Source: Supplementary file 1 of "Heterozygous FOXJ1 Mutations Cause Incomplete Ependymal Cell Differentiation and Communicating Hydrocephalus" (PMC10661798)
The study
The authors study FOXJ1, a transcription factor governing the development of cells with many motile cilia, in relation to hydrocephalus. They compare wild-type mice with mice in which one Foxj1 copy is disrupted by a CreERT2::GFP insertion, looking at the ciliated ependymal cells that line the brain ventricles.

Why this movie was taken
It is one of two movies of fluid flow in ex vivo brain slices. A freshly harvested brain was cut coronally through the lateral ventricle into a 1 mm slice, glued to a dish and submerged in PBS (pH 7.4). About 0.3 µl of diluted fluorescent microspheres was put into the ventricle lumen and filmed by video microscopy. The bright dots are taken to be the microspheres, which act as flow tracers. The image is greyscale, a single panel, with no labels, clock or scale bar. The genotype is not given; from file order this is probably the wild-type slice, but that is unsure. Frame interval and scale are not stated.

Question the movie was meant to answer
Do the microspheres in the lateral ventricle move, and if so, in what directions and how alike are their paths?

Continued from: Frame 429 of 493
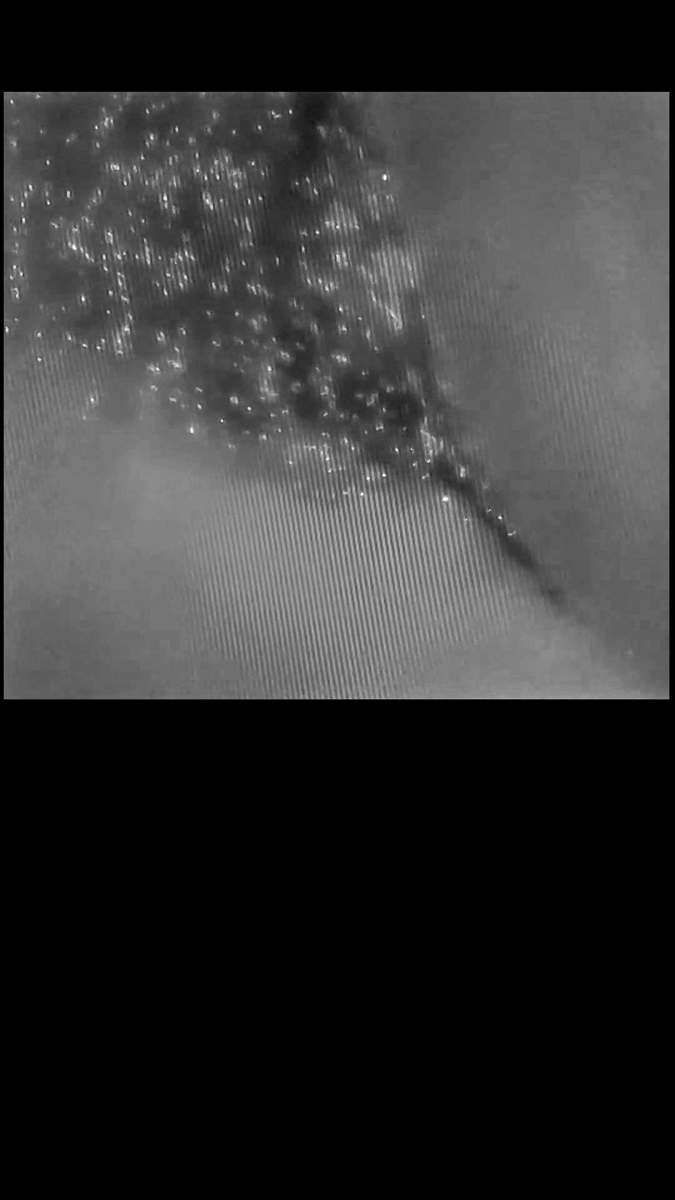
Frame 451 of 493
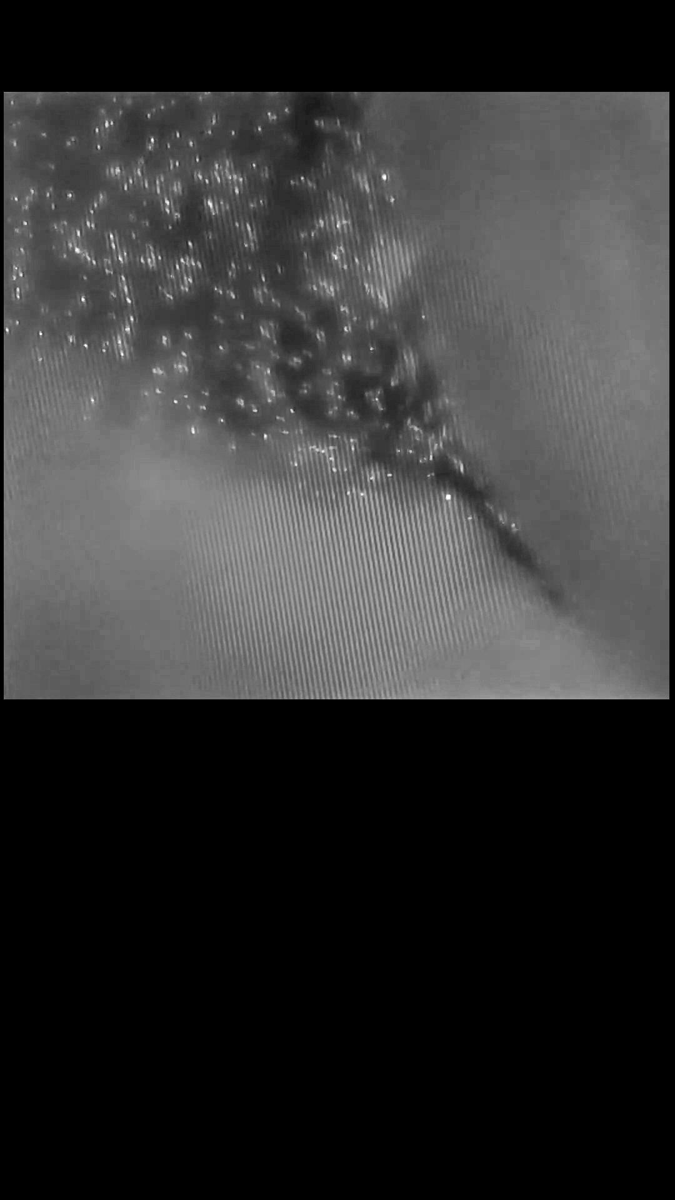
The fluid against the ependymal wall continues its outflow, in a single update completed by about frame 433, after which the pattern holds. The blurred pattern along that wall shifts away from the slit by about twice a lumen step and matches its earlier form well. The lower tip of the patch lies farther from the slit, a new streak of beads occupies part of the dark gap behind it, and the dense patch at the slit mouth has loosened. This is what successive batches of tracer leaving the slit would look like, and it extends the sequence seen at frame 429. Ciliary beating probably drives it, but changing focus could also reshape the patches.

More than nine in ten of the matched mid-lumen beads step toward the slit, and those along the opposite wall near the slit follow somewhat more slowly. The bead at the slit mouth advances about half as far as the lumen beads. The spots stuck to the ependymal wall stay put, so neither stream comes from the slice moving. Convection remains possible.

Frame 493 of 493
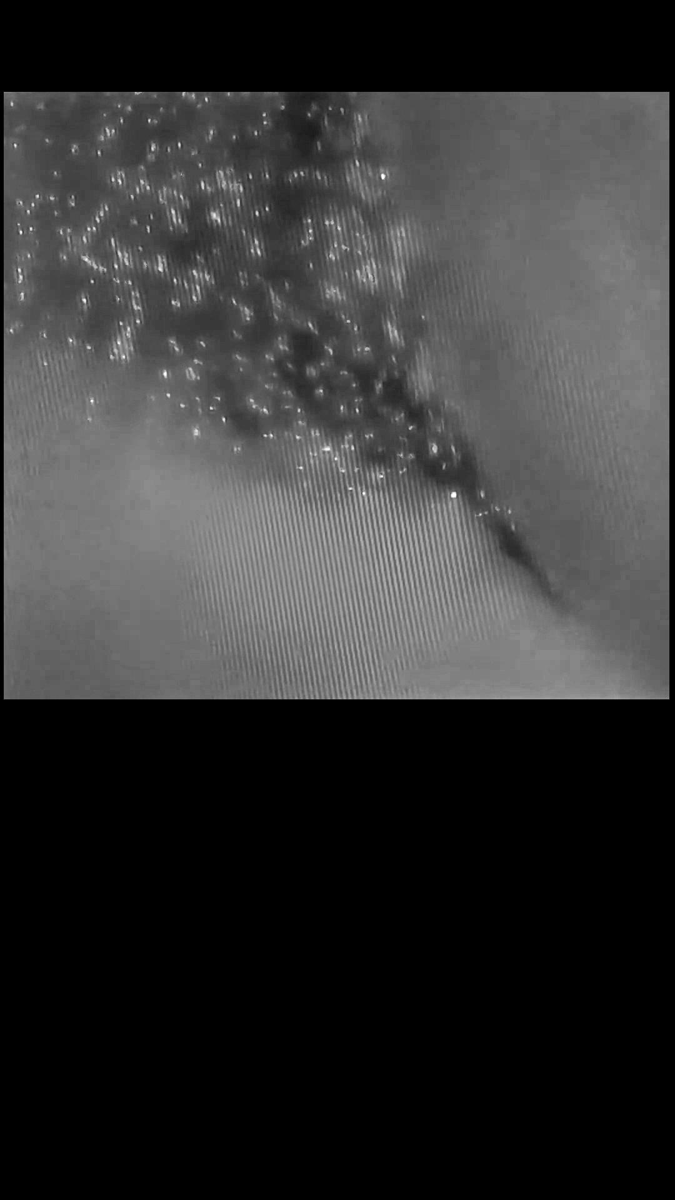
The fluid against the ependymal wall now gives its clearest outflow. In two updates, at about frames 452 to 458 and 473 to 475, a narrow blurred streak of beads just above the slit steps away from it along the wall. A second streak trails nearer the slit mouth and, in the later update, appears to move the same way by a larger step. Keeping their order makes this better than the earlier unmatched patches, though similar streaks could still be confused.

In the open lumen, nearly all the beads that can be matched shift toward the slit, two to three times as far as the slow bead at its mouth. Spots stuck to the walls barely move, so tissue movement explains none of this.

Overall, tracer moves in two opposing streams, with closely similar paths in the lumen, a faster and more blurred outflow beside one ependymal wall, and slower movement toward the slit along the opposite wall. Coordinated ependymal cilia probably drive the near-wall stream and the lumen returns it, but convection remains possible without a control with stopped cilia.

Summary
In healthy brain, motile cilia on ependymal cells, built under FOXJ1's control, push fluid along the ventricle wall. In this slice the cilia are unresolved; beads report only the fluid. The fluid circulates. In every update, most matched open-lumen beads moved toward the slit (about 95% of some 1,150 matches overall). The strip of fluid just off the ependymal wall leading into the slit moved the other way, typically about twice as far. This outflow weakened with distance from the wall and reversed into the lumen stream. Beads turned from one stream to the other at the slit mouth and along an arc farther out (frames 365 and 387). A compact clump in the outflow slowed as it neared that arc.

The footage loops: the last frame's bead pattern matches frame 1, which free beads could not recreate. The cut falls at frame 53, and frames 1–52 continue the ending. Real updates come about every 22 frames, and many frames mix two images, so stretched beads at frames 103, 190 and 299 are not flow. Spots stuck to the walls near the slit stayed in place, so the slice did not bend visibly. The bright bead at the slit mouth is a slow tracer that crept along the opposite wall throughout.

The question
Largely answered for direction. The microspheres move, in two main directions: toward the slit through the open lumen and away from it beside one ependymal wall. Lumen paths are closely alike, curving together toward the slit. Near-wall beads are blurred, so the outflow rests mainly on the shift of the whole pattern, which points away from the slit at every update, together with a few matched beads and clumps. Along the opposite wall most beads move toward the slit at about half to two thirds of the mid-lumen speed, and one far from the slit stays almost fixed. Looping means there is only one pass of evidence, about 24 distinct images. The movie does not show that cilia cause the flow, nor reveal genotype or true speed.

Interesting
First, the outflow is fastest close to the ependyma. Passive drift or convection should be slowed by a wall, so this favours a drive on the wall itself, probably cilia beating away from the slit, with the lumen returning fluid. In the paper's other slice movie, beads instead move one way through the lumen, fastest in its middle and slowest at both walls. That contrast would fit a difference in ciliary drive, but its genotype is not stated and the slice plane or injection could differ. I am confident of the opposing streams and moderately confident of a wall drive. Imaging before and after stopping the cilia would test it.

Second, the two walls behave differently. In other work, neighbouring domains of lateral-ventricle ependyma drive local flows in different directions [PMC11870595], and third-ventricle explants show whirls [PMC7017332]. Differently aligned or less active cilia on the opposite wall, or a different depth of focus, could explain the asymmetry. Confidence is low to moderate. Mapping basal-body polarity on both walls would separate these.

Third, the lumen stream does not fade: its large clump travelled about a fifth farther over frames 234–343 than over 125–234, and mid-lumen steps stayed similar to the end. This argues for a steady drive over fading injection flow, if updates are evenly spaced. Original timestamps and a temperature-controlled slice without beating cilia would test this and exclude convection.

